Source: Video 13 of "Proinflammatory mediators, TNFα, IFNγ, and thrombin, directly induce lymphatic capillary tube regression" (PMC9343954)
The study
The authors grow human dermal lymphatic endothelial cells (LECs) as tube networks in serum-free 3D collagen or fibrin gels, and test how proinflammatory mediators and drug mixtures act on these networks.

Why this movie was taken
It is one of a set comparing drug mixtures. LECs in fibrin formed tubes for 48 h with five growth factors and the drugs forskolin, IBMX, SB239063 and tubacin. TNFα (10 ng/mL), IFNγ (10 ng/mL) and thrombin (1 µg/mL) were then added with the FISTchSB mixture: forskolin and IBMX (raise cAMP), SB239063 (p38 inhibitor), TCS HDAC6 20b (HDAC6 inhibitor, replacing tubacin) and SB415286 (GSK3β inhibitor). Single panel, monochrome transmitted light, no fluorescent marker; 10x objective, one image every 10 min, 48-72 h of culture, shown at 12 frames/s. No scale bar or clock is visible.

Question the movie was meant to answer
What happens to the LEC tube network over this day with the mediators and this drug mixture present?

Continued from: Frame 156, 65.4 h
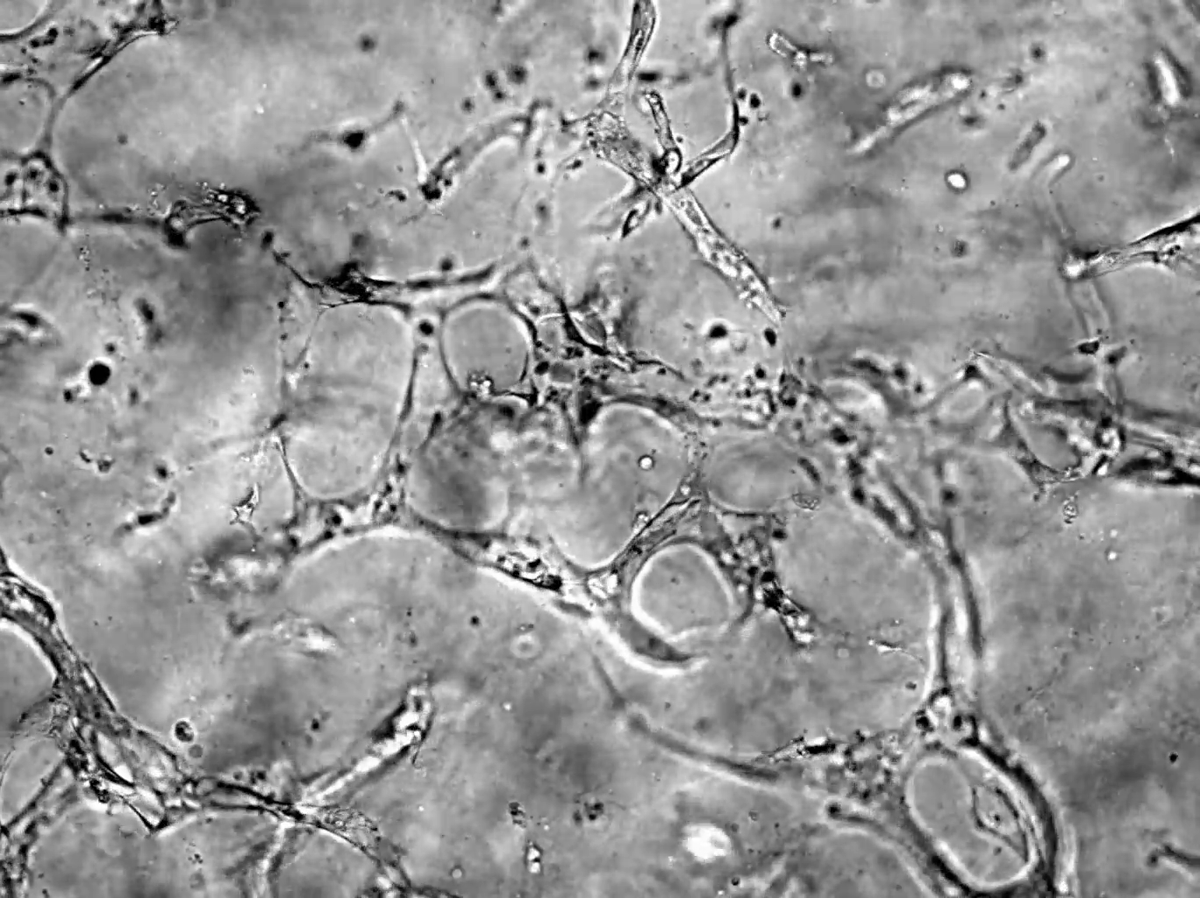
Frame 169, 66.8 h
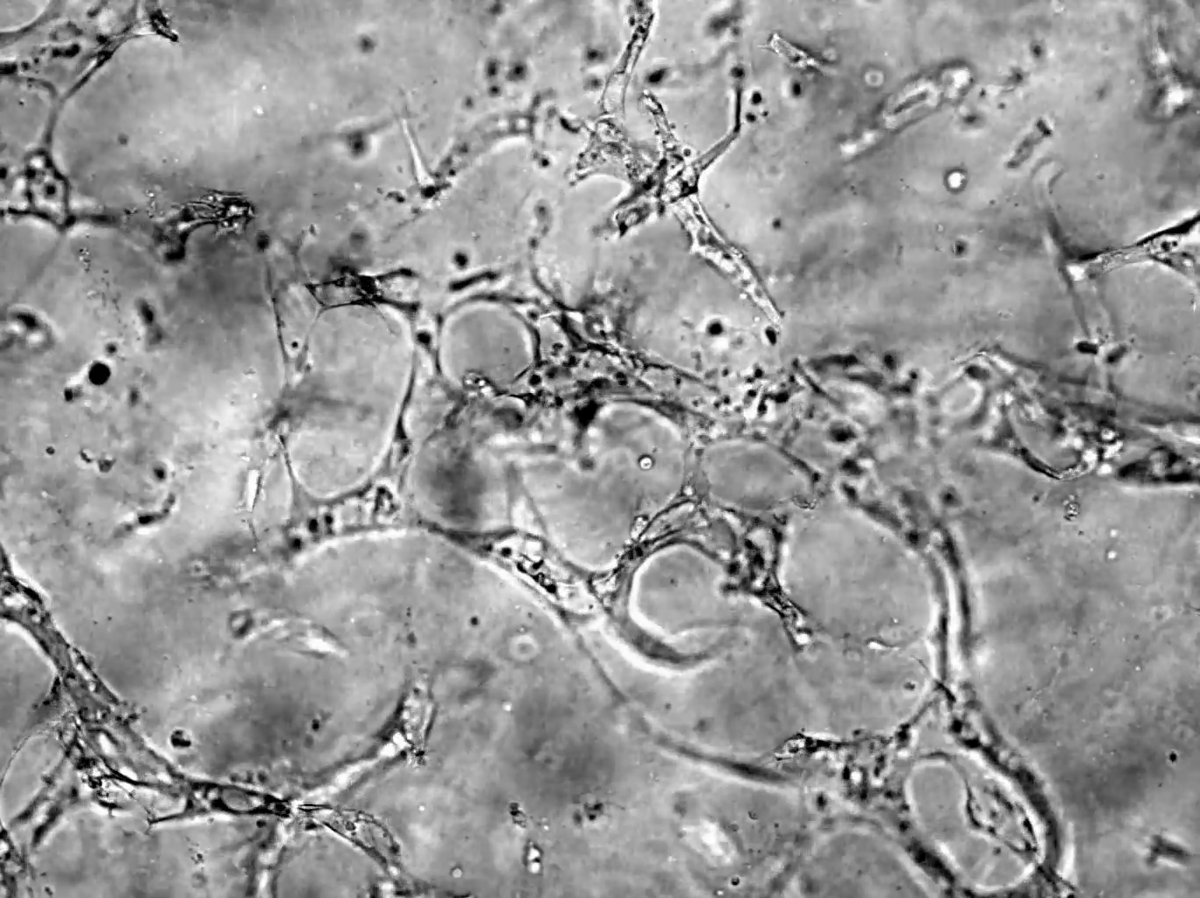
The lymphatic endothelial cells shift tension at the upper left: one hub attachment fails while the neighbouring wall is rebuilt. At about 66.0–66.1 h the strand running from the dark hub cell over the small upper oval parts, leaving a short isolated rod above an oval that remains enclosed. The hub cell's leftward process goes too, and its body reshapes into an open mesh, fitting failed adhesions followed by recoil. By 66.6 h the left wall of the upper-left oval runs as a continuous thin line that now leans away from the hub, so its thinning at 65.4 h was not a final loss.

The upper-right junction's ascending arm loses its contact with the dark body by about 66.2 h and straightens, while cells at the junction spread. The lower central oval opens further: the thin right border still visible at 66.2 h is gone by 66.8 h, and the cells that formed it bunch into a dark clump beside the stump of the former bridge. A fine line appears across the core, but a focus change near 66 h sharpens some edges, so that gain is tentative.

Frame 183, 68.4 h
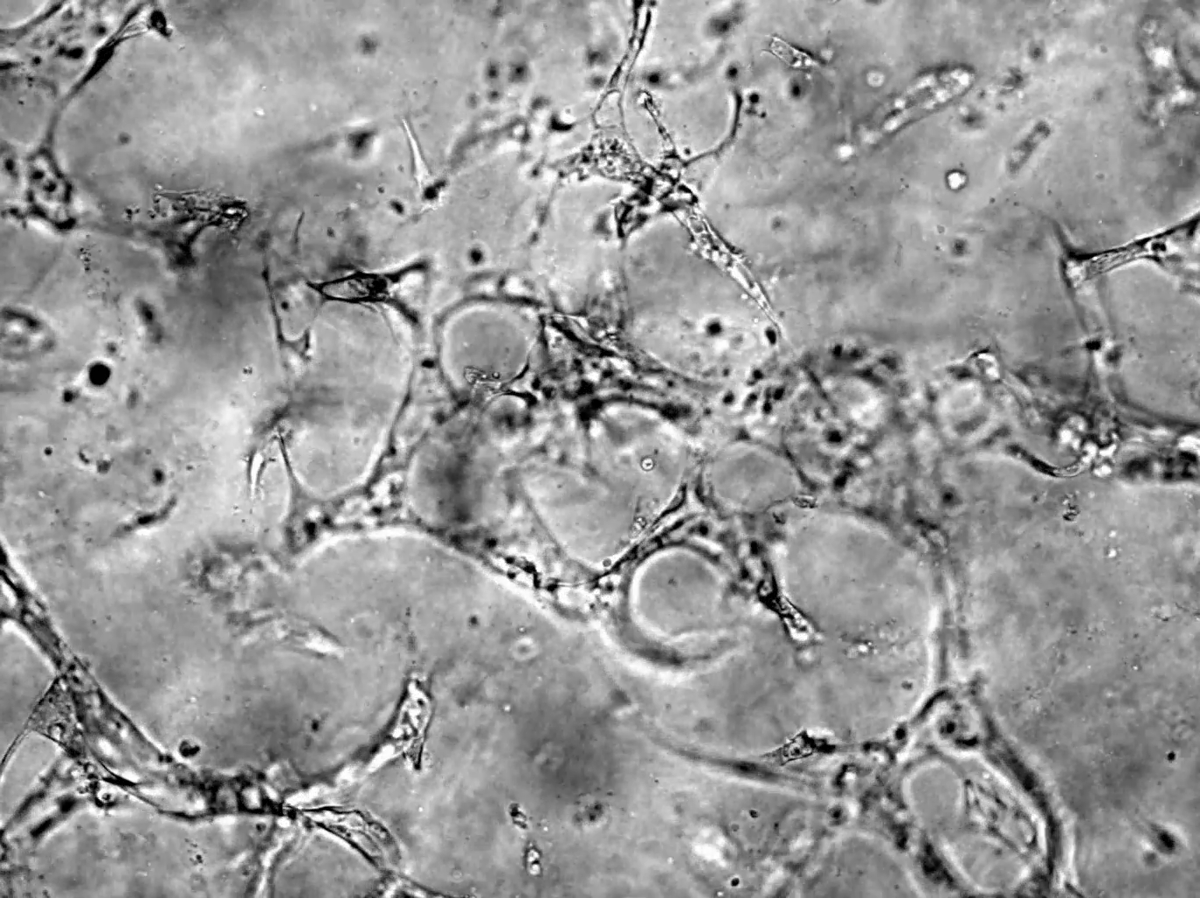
The lymphatic endothelial cells thin part of a main trunk, showing that thick links also lose substance. Where the right trunk joins the core, its oblique upper wall is stout at 67.1 h, loses substance from about 67.4 h, and by 67.9 h some of its cells gather into a dark cluster beside the small core oval and a granular patch at the trunk's bend. A pale, thin border still outlines the top of the large oval at 68.4 h, so the wall is depleted rather than clearly broken; the trunk below stays attached to the lower junction but narrows. Cells probably withdrew toward neighbours as junctions or adhesions loosened. Focus accounts for some of the fading, and no clear fragmentation points to death.

The upper-left wall also breaks mid-span by about 67.4 h, its upper end shortening into a hook and its lower end into a point, so the rebuilt wall again proved temporary under tension. The curved strand below the centre loses its upper part by 68.4 h, though focus has mimicked this before.

The fine line across the core persists, supporting a real new contact, and a lower-left trunk cell spreads into a thin triangular sheet.

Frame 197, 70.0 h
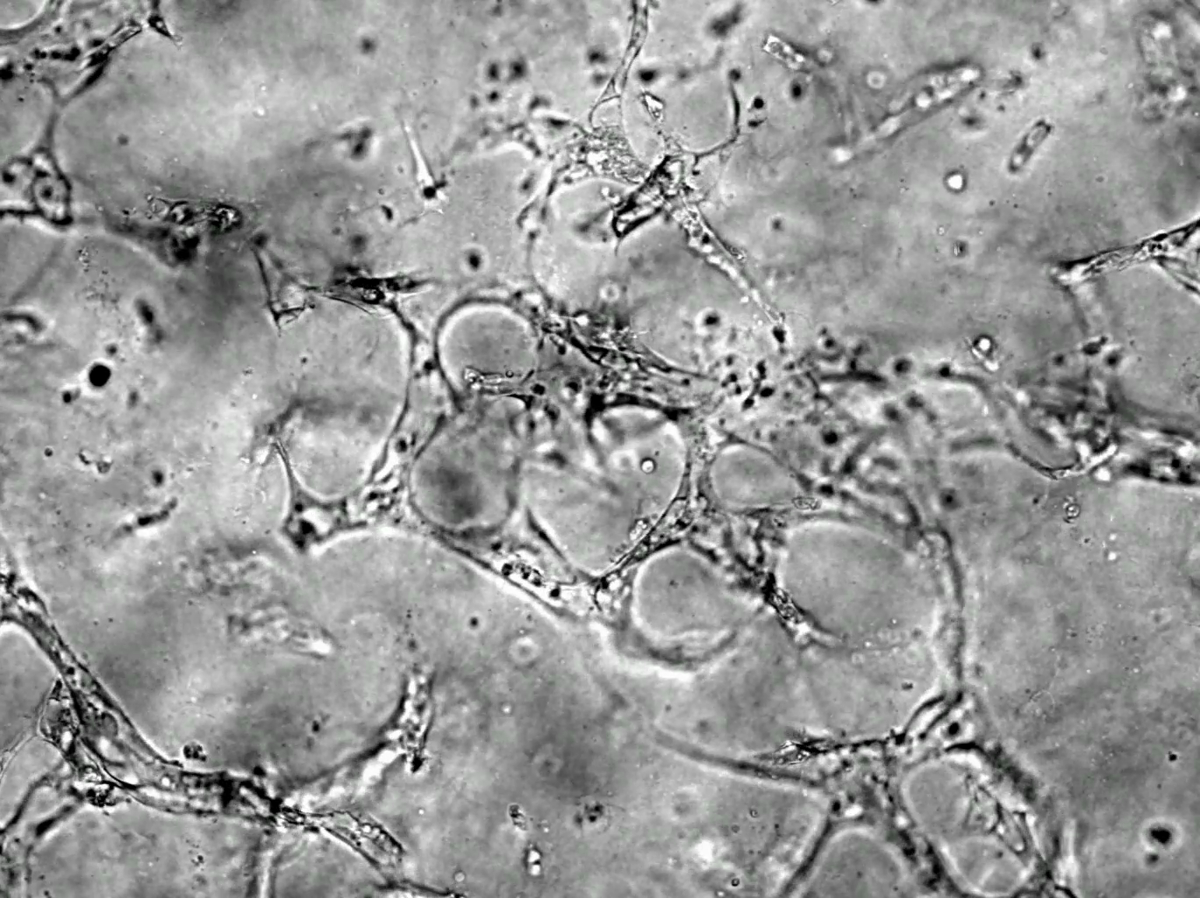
The lymphatic endothelial cells rebuild two links in the core while tension keeps shortening free ends. Left of the upper-right junction, a beaded arm extends down, and by about 69.1–69.4 h a thin curved line joins it to the upper central oval. This restores a link across the gap opened at 63.5 h, probably by protrusion and new adhesion.

The right trunk also refills: the cells gathered at its bend and beside the small core oval spread into elongated strands by 69.8–70.0 h, and a continuous curved wall again runs toward the core. These cells had therefore rearranged rather than died, though focus helps the wall stand out.

At the upper left, the broken wall's hook draws up into a small triangle near the hub, so the oval stays open, and the hub cell flattens into a dark spindle. The triangular sheet on the lower-left trunk also gathers into a narrower, granular mass. Even after 22 h, repair has not ceased.

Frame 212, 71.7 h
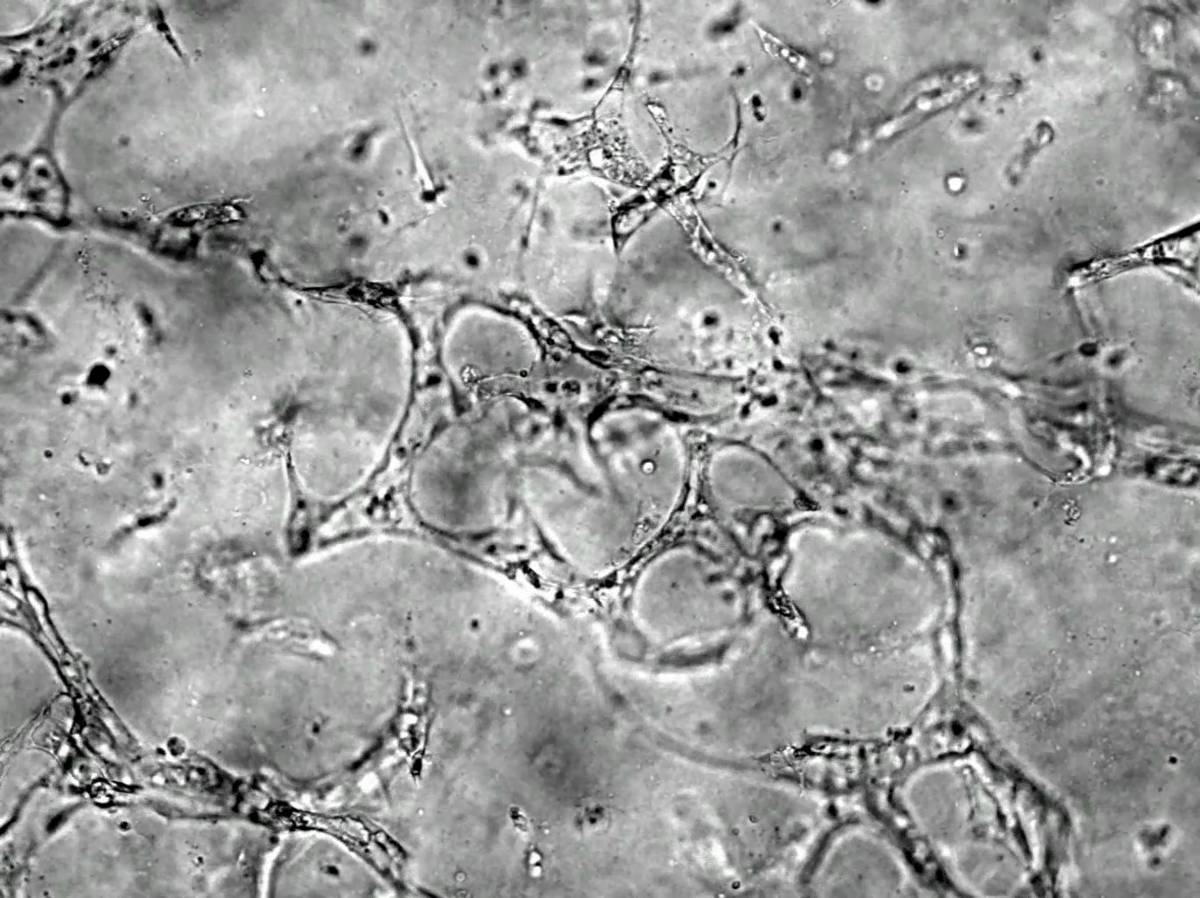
The lymphatic endothelial cells finish the day still connected and remodelling, so this network is pruned and rearranged rather than dismantled. At the upper left, the small triangle left by the failed wall flattens through about 70.9–71.1 h, and by 71.7 h its cells form a nearly straight strand linking the left-hand branch to the hub. Actomyosin tension probably drew the slack process into line between two surviving attachments, though the oval below stays open.

In the core, the lower central oval, open since about 65.4 h, is walled in again by about 70.4–70.7 h as its lower wall curves up to meet the cells on its right. The right trunk's upper wall persists as an arched border over the large oval. Cells beside it gather into a denser junction as the pale taper of the neighbouring stump shortens. Above, elongated strands reach toward the right-hand network, but focus obscures their continuity. The link restored at about 69.1–69.4 h straightens by 70.7 h, as if under load, and stays traceable to the upper central oval, though its lower part becomes faint.

Persistence like this fits protection by the drug mixture. In a companion fibrin field with the same mediators but only forskolin, IBMX, SB239063 and tubacin, the tubes had broken into granular fragments well before this stage.

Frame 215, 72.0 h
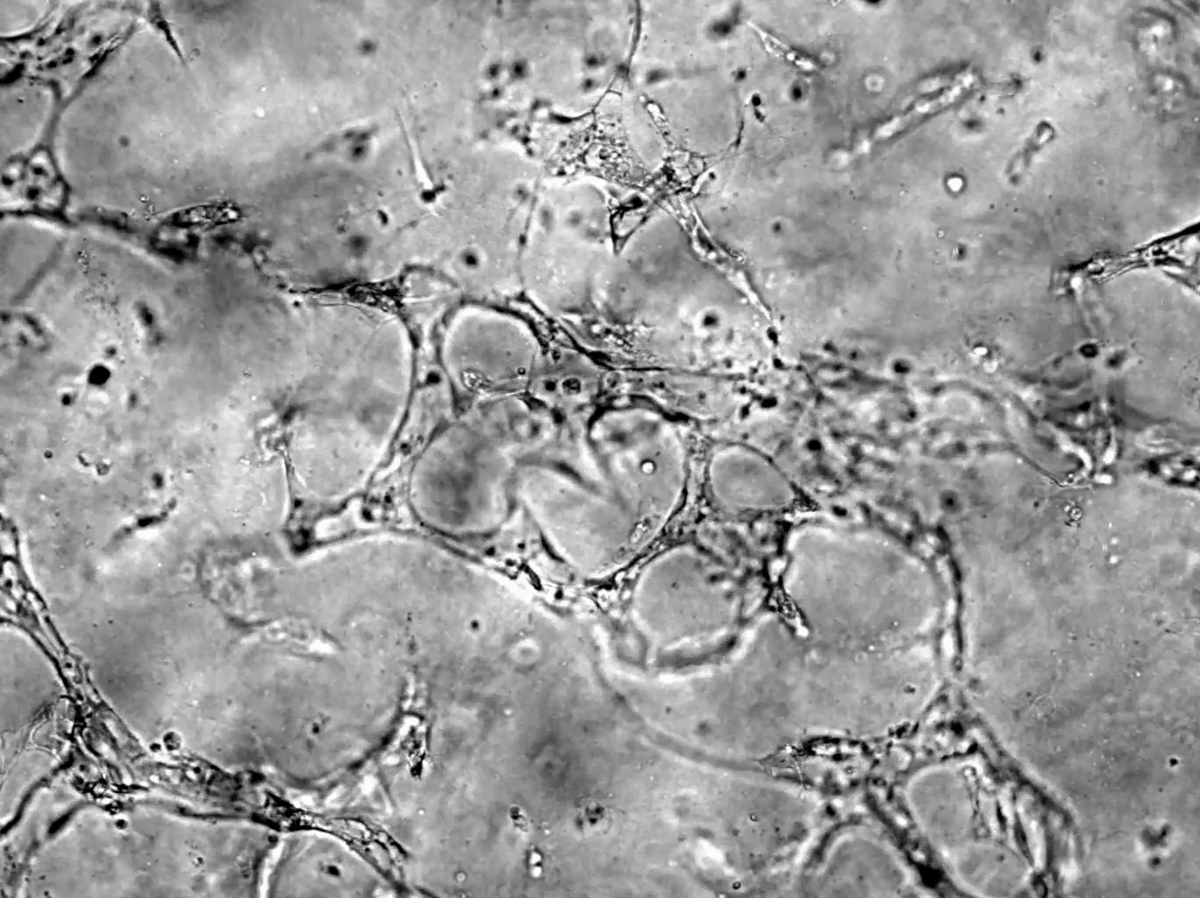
The lymphatic endothelial cells are still shifting attachments in the last minutes, and the upper-left link shows how provisional a new connection can be. The strand that had just joined the left-hand branch to the hub loses its dark, compact left end by 71.8 h, and by 72.0 h only a faint, broken line remains there, while its hub side stays dense. The cell is probably thinning or letting go at the distal end; local blur prevents calling it a clean break. Calling it a straight link between two surviving attachments was therefore probably too secure.

At the same hub, cells push out a low bump that becomes a small rounded loop by 72.0 h, fitting protrusion along neighbouring cells.

The central ovals and main trunks of the core hold, and the lower central oval keeps its curved lower wall. After 24 h with the mediators, the network survives through continual loss and repair. Companion fields place this between two outcomes: tubes without mediators also remodel but persist, while tubes with mediators and no GSK3β inhibitor disintegrate.

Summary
Lymphatic endothelial cells hold a tube network together through cell-cell junctions and fibrin adhesions, with protrusion balancing actomyosin pull. At 48.0 h these cells form a branched network around rounded ovals. From 48.3 h thin links fail, often with release followed by recoil: a branch parts at 48.3–48.6 h, an oval partition at 49.6–49.8 h, the strand joining the upper-left tubes to the upper branch point by 50.9 h and a long strand by 51.7 h. One cell condenses as if apoptotic by 49.8 h, but widespread death is not seen. A broad trunk from the upper branch point tapers, and from about 55.6 h is tied to the right-hand network only by threads that break and re-form; it ends free.

Repair runs alongside. Cells rebuild a core strand by 52.9 h and a lost outer wall by 61.8 h, though that wall breaks again by 67.4 h. Between 63 and 68 h several bridges give way, the lower central oval opens and the right trunk's upper wall thins; the trunk wall refills by 70.0 h and the oval closes by about 70.7 h. At 72.0 h the network is simpler, with fewer outer links and a more granular upper junction, but its core ovals and main core trunks persist. Contraction and protrusion stay active throughout, though the pace eases: images one hour apart become more alike (correlation 0.45 at the start, 0.64 at the end, part of which may be focus), and many new contacts last only hours.

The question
The network survives the day in pruned, rearranged form: cells lose peripheral links but keep a connected core, without general collapse. The 48.0 and 72.0 h frames show this best; 54.1 and 65.4 h show loss, while 61.8 and 70.0 h show repair. Companion fibrin movies give this meaning. With the same mediators but only forskolin, IBMX, SB239063 and tubacin, tubes become granular from about 58 h and are mostly fragments by 60–64 h, as expected from mediators known to drive blood endothelial tube regression and apoptosis (PMC9441561). Adding SB415286 to that set keeps a connected network to 72 h, much as here. This supports GSK3β inhibition as the protective addition, with the change of HDAC6 inhibitor not needed to explain survival. Link loss cannot be credited to TNFα, IFNγ or thrombin, because the field without mediators also loses thin links and remodels. These are single fields, no movie gives FISTchSB without mediators, and focus shifts with no lumen, junction or death marker leave tube patency and viability unresolved.

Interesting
First, cells often rebuild links along the path of a lost one, as at the upper-left wall (lost by 56.5 h, rebuilt by 61.8 h). Retraction fibres, remodelled fibrin or the tunnels that tube-forming endothelial cells cut in matrix (PMC9441561) may guide them. Confidence is moderate for the reuse, low for the cause; membrane-labelled cells in fluorescent fibrin, with local ablation of the track, would test it.

Second, ovals in the core tend to outlast free tips and single bridges, and re-close after opening: the lower central oval was open from about 65.4 to 70.4 h. Attachments on several sides may share tension. Confidence is low to moderate; tracking link lifetimes against connectivity in many fields, with laser cuts and ROCK or myosin inhibition, would separate geometry from contractility.

Third, the vesicle-filled part of the core diagonal band swells and thins between 58 and 62 h, suggesting cytoplasm or whole cells shift along a link before it stabilises. Confidence is low, since focus changes too. Mosaic cytoplasmic and nuclear labels with VE-cadherin imaging could distinguish transport, cell migration and junction maturation.

